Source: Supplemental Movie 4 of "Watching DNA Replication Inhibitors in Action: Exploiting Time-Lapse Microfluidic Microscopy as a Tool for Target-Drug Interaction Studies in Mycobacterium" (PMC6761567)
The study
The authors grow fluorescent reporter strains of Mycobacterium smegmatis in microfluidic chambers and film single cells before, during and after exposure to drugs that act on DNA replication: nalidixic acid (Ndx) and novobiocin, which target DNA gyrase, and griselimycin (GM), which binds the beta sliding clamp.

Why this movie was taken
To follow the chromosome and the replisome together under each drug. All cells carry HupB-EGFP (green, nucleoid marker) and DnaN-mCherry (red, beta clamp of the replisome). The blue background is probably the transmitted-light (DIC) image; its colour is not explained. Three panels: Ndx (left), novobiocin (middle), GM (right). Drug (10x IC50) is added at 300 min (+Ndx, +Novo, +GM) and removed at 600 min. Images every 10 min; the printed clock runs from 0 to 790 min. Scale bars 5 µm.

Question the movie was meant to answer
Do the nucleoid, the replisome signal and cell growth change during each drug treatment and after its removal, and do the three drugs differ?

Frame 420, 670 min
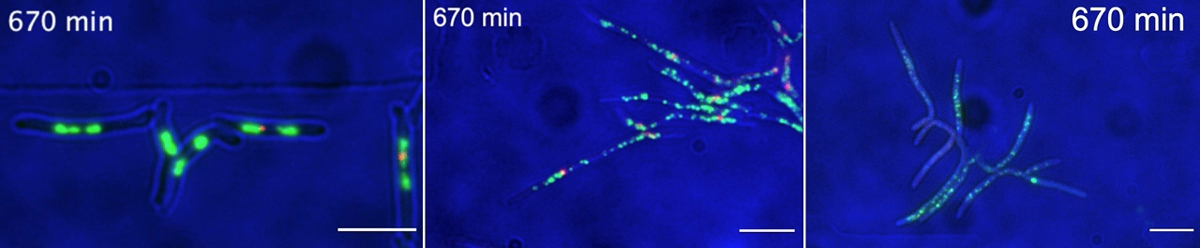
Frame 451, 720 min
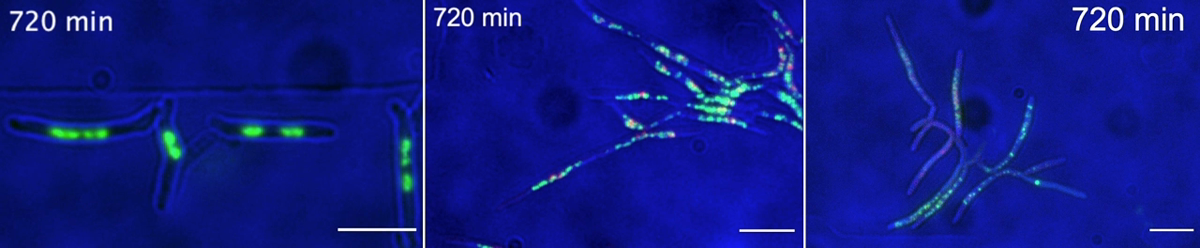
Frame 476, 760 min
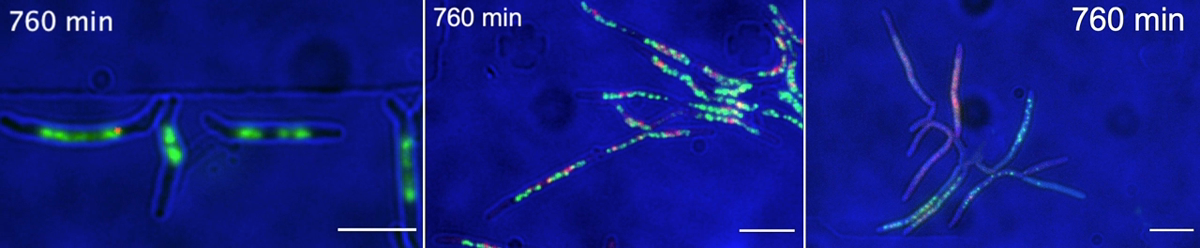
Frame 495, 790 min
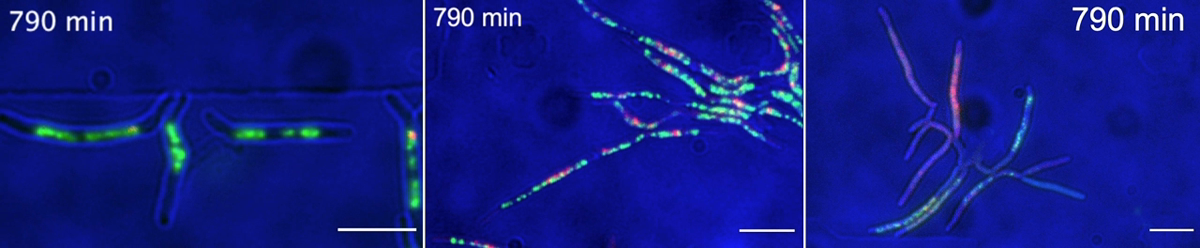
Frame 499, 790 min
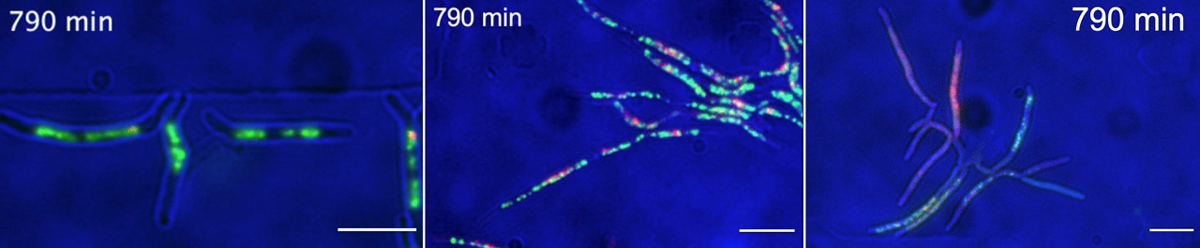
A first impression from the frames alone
DnaN rises late after griselimycin removal, to very different levels in related cells, without forming single foci. Frames: DnaN is almost undetectable in most GM cells from 320 min. From about 720 min, roughly two hours after washout, it rises along the whole upright cell and then the upper cell, while their HupB beads disappear. A clamp only released from forks should become diffuse when the drug enters and should not brighten hours later, so the rise suggests new DnaN-mCherry or stabilised protein. Established: griselimycin resistance in M. smegmatis has been linked to amplification of a chromosomal segment carrying dnaN and the origin. Inference: repeated initiation without fork progress, or a damage-induced increase in dnaN expression, could raise clamp dose in some cells. Autofluorescence of dying cells, or slow mCherry maturation, is the main competing reading.

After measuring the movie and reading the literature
Sliding clamp rises unevenly after griselimycin washout
After a clamp-blocking antibiotic is washed away, red signal from the tagged clamp protein rises in seven of eight measured cell regions of one mycobacterial microcolony, strongly in one and not at all in a growth-arrested relative, for reasons the movie cannot settle.

What cannot be tested comes first. There is no untagged control, unrelated mCherry, origin-to-terminus ratio or dnaN transcript, so the cause stays open.

The observation is real. In the griselimycin panel, red rises late in 7 of 8 regions of one microcolony, and at least about two-fold in 6. This holds in pixels matched for green brightness and at three crosstalk corrections. The upright cell gains 5.4-fold by that measure and 8-fold in integrated raw red, while its HupB-EGFP total rises by under a fifth and it lengthens from 69 to 100 pixels. It passes twice its baseline near 700 min. Background is steady. The long right cell, which had condensed to one HupB spot and stopped elongating, stays flat. Beads flatten rather than disappear, and the red is lumpy.

Several measurements limit the story. Compared with 0-90 min, the panel ends only 1.5-fold brighter raw, or about 3-fold corrected. In Movie S3, 4 of 7 Alpha-EYFP/DnaN arms rise beyond their own EYFP, one falls, and the panel mean only regains its pre-drug level. The ParB-mNeon/DnaN panel rises mostly during drug. The novobiocin panel of the same strain also rises after washout, so griselimycin is not required; nalidixic acid panels and Movie S1 show no clear late rise. Elongation does not predict brightness across eight regions, and one barely growing region reddens. So dying-cell autofluorescence is unlikely but not excluded.

I conclude, with about 85% confidence, that total tagged clamp rises in this colony. The cause is inferred. General recovery of dnaN expression in surviving filaments fits best, because novobiocin does the same. Extra dnaN copies from repeated origin firing remain possible: the paper shows oriC multiplication. But the rise is too fast for dosage alone, ParB-mCherry is a weak control, and in pneumococcus a related dosage idea was argued against by the paper I opened.

The source paper describes diffuse DnaN under drug and multiple foci on washout. Fig. 4A stills visibly redden, Fig. 5 plots only HupB, and the supplement shows HupB with Hoechst. In the passages read it does not state the late total rise or its unevenness. That uneven rise, in one colony and partly in a second, is what is left as new. It deserves single-cell dnaN and copy-number measurements, but is not yet evidence of target overproduction as a survival response.

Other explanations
1. Extra dnaN copies from repeated origin firing under GM (about 0.3, untested). For: the paper reports ParB/oriC multiplication; ParB-mNeon panel rises during drug. ParB-mCherry also climbs (10.7 to 48.7), but that signal flickers between frames and its EYFP rises too (55 to 81), so it is weak support. Against: a 5-8x rise in about 90 min in one cell is too fast for dosage alone; novobiocin also rises; the pneumococcus paper I opened found induction did not follow origin-proximal dosage.
2. DNA-damage or clamp-stress induction of dnaN, or clamp stabilised by bound drug (about 0.12). For: rise during drug in one strain; the paper suspects SOS in some GM cells. Against: Ndx gives no late rise; no reporter.
3. Autofluorescence of dying cells (about 0.05). Against: the brightest cell elongates, and the cell that condensed to one HupB spot and stopped is flat. That is one cell, and the slow-growing branch does redden, so this is disfavoured, not excluded.
4. Focus, lamp, display or crosstalk artefact (about 0.05). Against: cell-specific rise with stable background, persists in green-matched pixels and at three slopes. Absolute display scaling is unknown.
5. Delayed mCherry maturation: could shift timing; not testable. 
6. Release of clamp from forks alone: does not fit rising integrated red.

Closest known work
Nearest: PMC6761567, the source (opened): same strains and drug, diffuse DnaN, washout foci, oriC multiplication. Left as new: the total red rise after washout and its unevenness between relatives (one colony, partly repeated in S3).
PMC10421592 (opened, passages): M. smegmatis mCherry-DnaN with mitomycin C or griselimycin; more DnaN foci after damage, mutasome foci lost with GRS; passages read concern foci, not total clamp after GRS removal.
PMC8394987 (opened, passages): pneumococcus; earlier work proposed dosage of origin-proximal genes under replication stress, but this paper argues against dosage as the trigger. It corrects my first report, which cited it only from its abstract.
PMC6056748 (opened, passages): DnaN-EGFP under topoisomerase I inhibitors; more foci, no level change in passages read.
PMC10817943 (opened, passages): mycoplanecin producer carries a second DnaN gene, presumed self-resistance; no imaging.
Kling et al. 2015 (dnaN/oriC amplification in resistant strains): not opened; known only through PMC6761567.

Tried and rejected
30-fold rise in my first version: dropped, because it rests on a near-zero corrected baseline; green-matched pixels give 5.4x. Claim that washout triggers the rise: rejected as general (S3 ParB-mNeon rises under drug). Claim that it is GM-specific: rejected (novobiocin panel). Claim that living versus arrested explains it: narrowed to one flat arrested cell; the slow branch reddens and elongation is uncorrelated. Claim of accumulation above pre-drug level: holds about 1.5-3x in the main panel and about 3x in S3 ParB-mNeon, fails in S3 Alpha-EYFP. ParB-mCherry as dosage evidence: demoted because of flicker and a parallel EYFP rise. Whole-panel raw red alone is dominated by crosstalk before 650 min. One script failed on an empty mask and was rerun. Searches found no report of total DnaN after GM washout.

